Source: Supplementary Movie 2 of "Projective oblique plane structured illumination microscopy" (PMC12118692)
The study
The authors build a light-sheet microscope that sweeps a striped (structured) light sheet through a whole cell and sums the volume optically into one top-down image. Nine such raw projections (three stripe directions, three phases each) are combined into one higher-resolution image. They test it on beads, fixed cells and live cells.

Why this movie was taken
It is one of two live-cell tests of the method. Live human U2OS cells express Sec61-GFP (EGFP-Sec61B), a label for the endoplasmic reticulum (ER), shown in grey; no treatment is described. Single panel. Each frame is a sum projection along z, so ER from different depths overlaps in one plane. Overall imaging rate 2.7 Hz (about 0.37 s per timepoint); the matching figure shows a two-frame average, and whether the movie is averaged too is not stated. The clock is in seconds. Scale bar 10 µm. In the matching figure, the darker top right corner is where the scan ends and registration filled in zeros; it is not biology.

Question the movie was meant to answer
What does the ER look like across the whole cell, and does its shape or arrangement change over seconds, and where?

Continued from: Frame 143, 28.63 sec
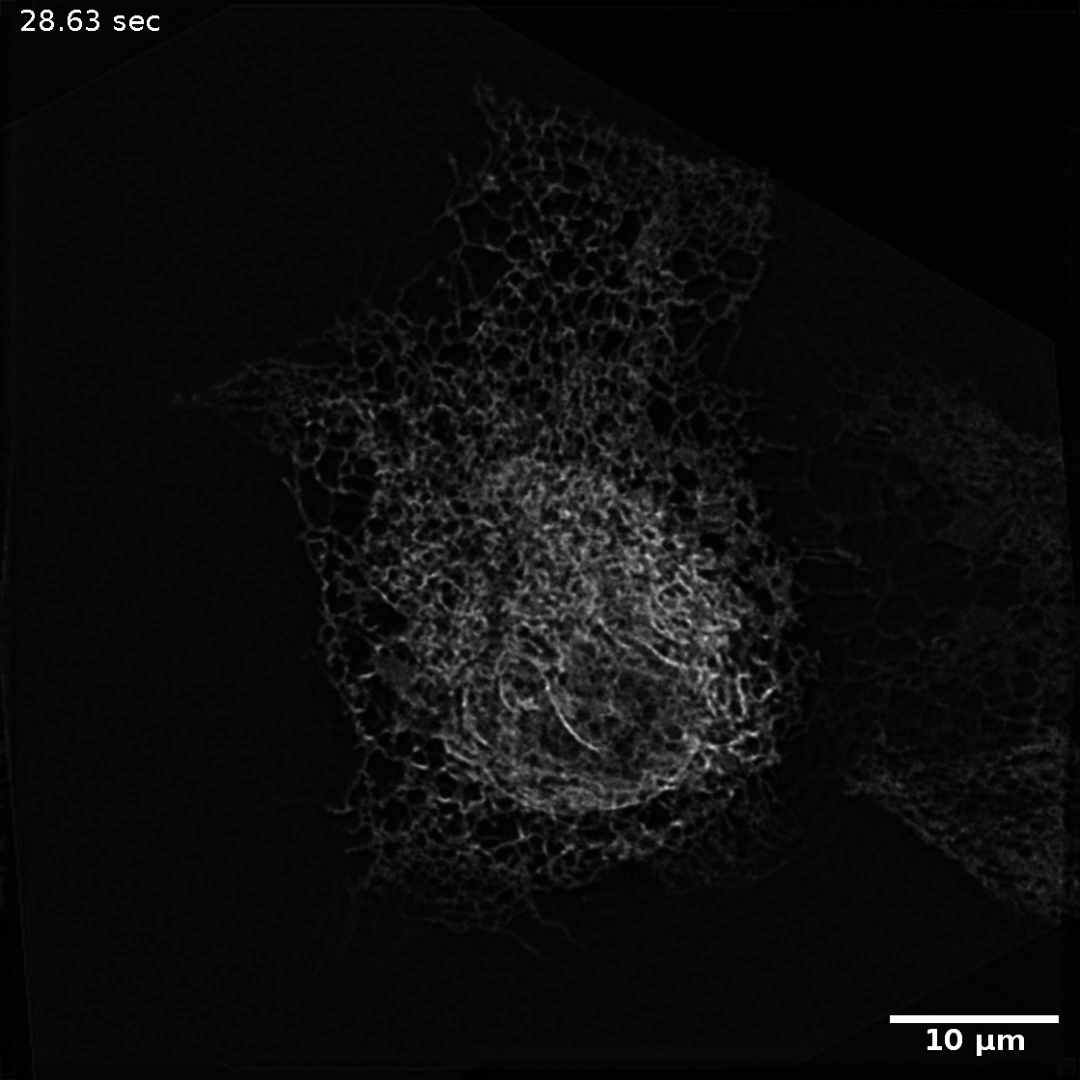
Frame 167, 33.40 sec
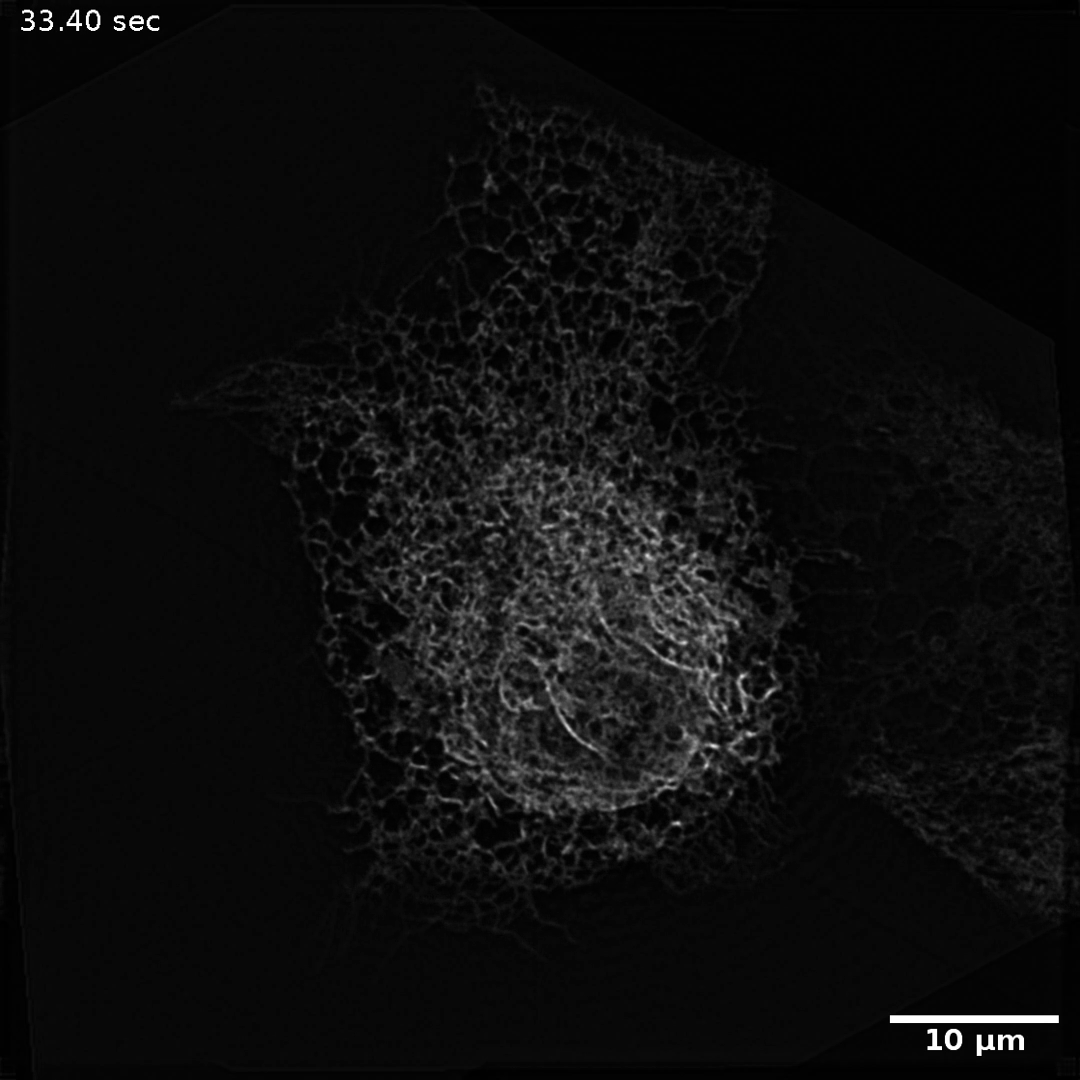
The ER on the right side of the nucleus shifts from small curls back towards aligned strands, while the whole-cell layout holds. The curls left by the earlier loop open into roughly parallel oblique strands, and the long bright line below them becomes more continuous, reaching to the right flank. Tubules drawn along a shared track or pulled taut could do this, but overlap between depths could also join separate strands in projection.

At the right flank, the element's upper half curls into a bright hook. It and a thin strand enclose a small opening until about 32.7 s, when the strand's far side fades and leaves the hook open. The lower half of the element weakens relative to the upper half, while the hook stays joined, at least in projection, to the oblique strand beside it. Membrane flowing or tension shifting along a new route is possible. This again fits a group of flexible strands rather than one bending element.

Near the lower right nuclear edge, a dark round opening outlined by ER, about 1 µm across, keeps its place through the interval, as it has earlier; it may surround an unlabelled organelle or simply be a stable gap in the mesh.

In the upper lobe, tubules turn some rounded openings into more angular polygons, so the rounding was reversible. The left flank patch and the long curved line over the nucleus persist.

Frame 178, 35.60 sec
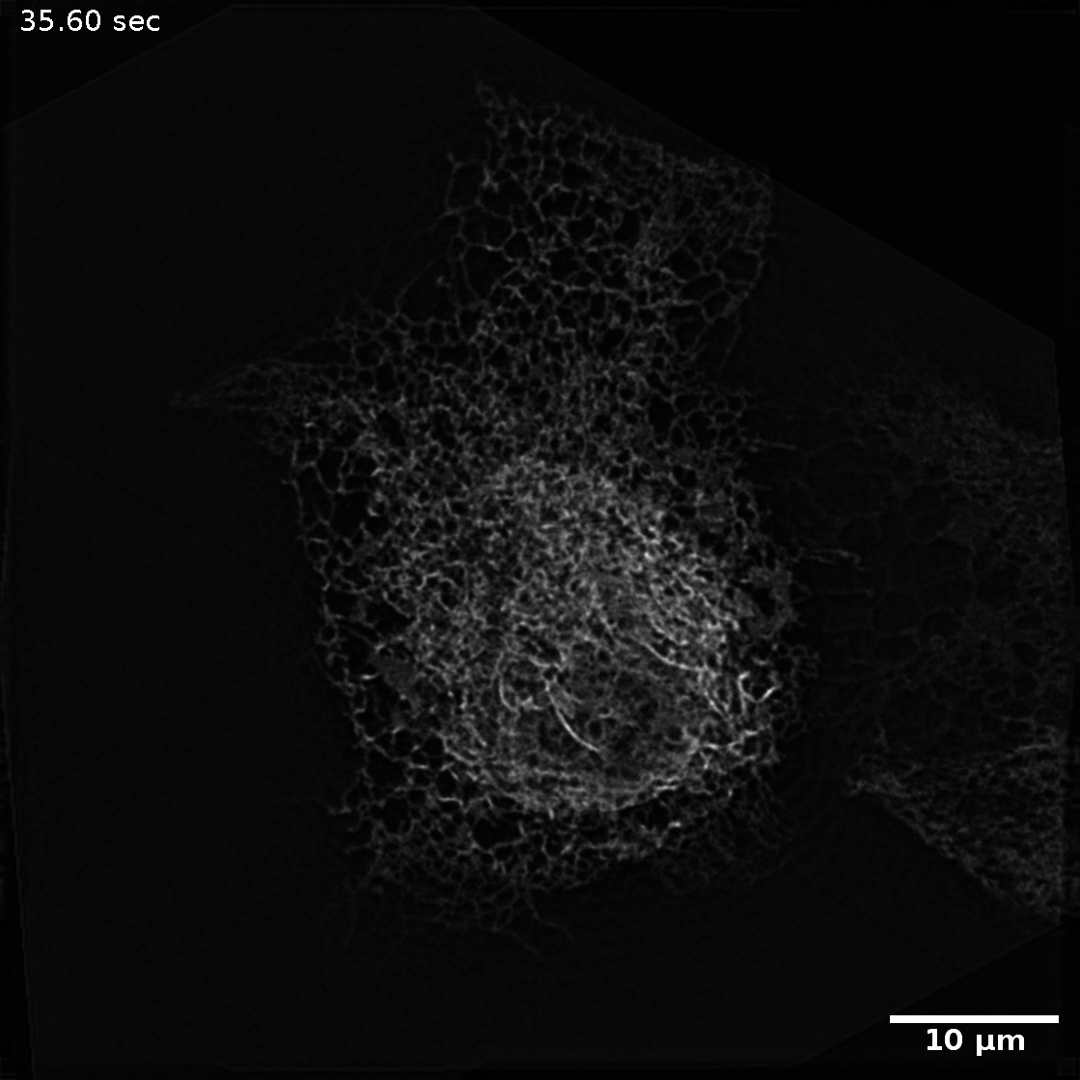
The ER at the right nuclear flank reshapes again within about two seconds. The hook opens further into a broad curve that runs through a thin strand into the bright oblique strand beside it, while the lower half of the original element keeps fading. The two strands stay joined in projection, so there is no sign of a break here; membrane probably follows, or is pulled along, this newer path, although a lower arm tilting out of line would also look weaker.

The round opening near the lower right nuclear edge remains where it was, so it is a stable feature on this timescale. That is compatible with ER around an unlabelled organelle, but a lasting gap in the mesh would look the same. The long oblique line also stays continuous from the nuclear region to the right flank, which makes it a second persistent line rather than a brief alignment.

The right flank patch and the opening beside it keep their form over this short span. In the upper lobe, tubules adjust polygons only slightly, while the left patch and the long curved line over the nucleus persist.

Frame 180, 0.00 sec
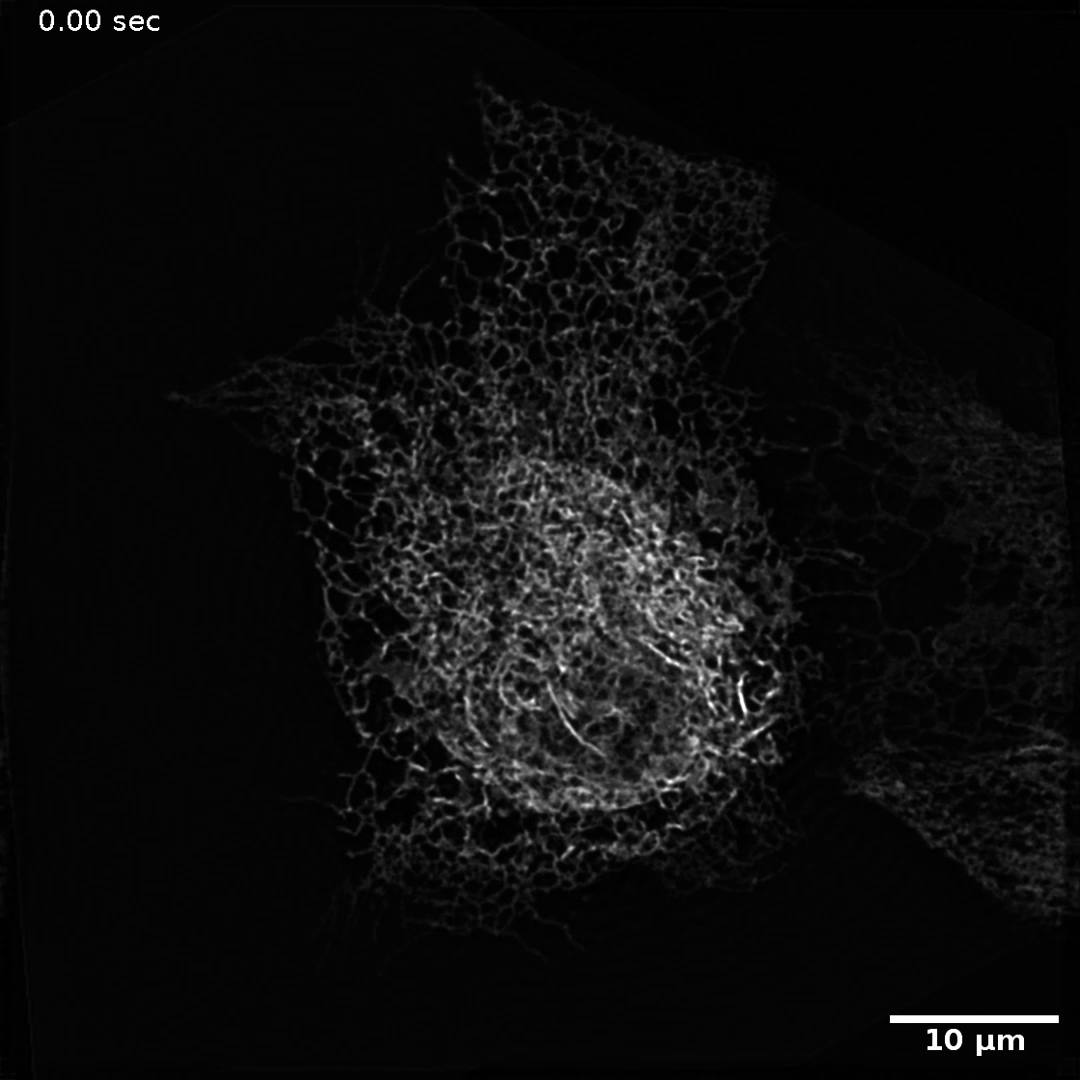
The clock has returned to zero and the ER is back in its opening arrangement, so the movie has restarted; this is not a sudden reversal by the cell. The useful comparison is start against end, which gives the net change over about 36 seconds.

Over that span the cell keeps its ER extent, tapered corners, dense perinuclear region and left flank patch, while tubules redraw many individual polygons. The thin upper lobe and left margin lose more of their starting pattern than the ER over the nucleus does, though summed layers there could mask some change. The right flank patch ends with a lasting opening of nearly 1 µm² in its side. The right-flank element begins as a nearly straight, bright rod and ends as a curved hook joined to an oblique strand, with its lower half faded.

Two lines over the nucleus barely move, the long curved one and the bright oblique one at its upper right, which ends longer than it began. Both fit envelope folds or stable edge-on sheets. In the neighbouring cell, tubules now cross an opening that was empty at the start. The brightest ER ends about a quarter dimmer, probably from bleaching rather than ER loss.

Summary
The ER of this U2OS cell is one connected membrane system that keeps its cell-wide layout while continually reshaping locally. In other work, curvature-forming proteins, atlastin-driven fusion and microtubule-based pulling maintain such networks; none is labelled here. EGFP-Sec61B shows a polygonal tubule mesh in the thin periphery, denser overlapping ER around the nucleus, and small filled flank patches that are probably sheets or dense tubule mats.

From 0 to 10 s, tubules redrew polygons in the upper lobe and along the left margin. A bright, straight element at the right nuclear flank bent into an S by about 4 s, relaxed by about half by 8–9 s, sharpened again at 14–16 s and was nearly straight by 19 s. At 16–17 s an opening broke into the right flank patch and stayed. Between 18.7 and 20.2 s a new tubule crossed a large opening in the neighbouring cell at roughly 2.5–3 µm/s. A rounded loop appeared beside the nucleus by 23.9 s and dispersed by 28.6 s. By the end, the flank element was a hook joined to a side strand. The clock then restarted. A long curved line and a shorter oblique line over the nucleus stayed put throughout.

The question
The movie answers the question in large part. Across the cell, the ER is a peripheral tubule mesh continuous with dense perinuclear membrane (0.00 s). Its arrangement does change within seconds. The pattern changes more in the thin upper lobe, left margin and neighbouring cell than over the nucleus (0.00 against 33.40 s), with conspicuous single changes at the right side of the nucleus (4.77, 23.86 and 33.40 s) and in the right flank patch (15.0 against 19.08 s). Overall extent, the left flank patch and the two nuclear lines persist.

One tubule extension can be followed directly, but fusion, breakage and forces are not reported. Summed depth makes crossings look like junctions, especially near the nucleus, hides vertical movement and may mask change there. Gradual dimming, about a quarter of the brightest signal and probably bleaching, prevents reading signal loss as ER loss.

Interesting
1. The neighbouring cell extends a tubule about 4 µm across an open space in 1.5 s, loses its middle, then spans the gap again. This is probably motor-driven sliding on a microtubule, with moderate confidence from its speed and straight path; fast ER tubules elsewhere reach about 5 µm/s (PMC8472773). Imaging microtubules and ER together, with kinesin-1 inhibition, would test it.

2. The right-flank ER bends, partly relaxes and bends again, then becomes part of a hook. A side tubule meets it as it relaxes and parts before it sharpens. It may be a flexible bundle under changing tension; in other cells, motor or organelle contacts are proposed to drive movements of central ER tubules (PMC8355327). The shape change is clear; the cause is a guess. Volumetric imaging with microtubule and organelle markers, with and without brief nocodazole, would test it.

3. The long curved line and the oblique line over the nucleus barely move while nearby ER rearranges. They could be nuclear-envelope folds, with moderate confidence; stable overlying ER sheets are possible. A lamin or nuclear-pore marker and a z-stack would distinguish them.

4. The right flank patch yields to an opening of nearly 1 µm² that lasts to the end. A fenestration may have widened, or a dense tubule mat rearranged, with low confidence. Faster super-resolution imaging with reticulon and CLIMP-63 markers, followed by electron microscopy of the same cell, would test this.

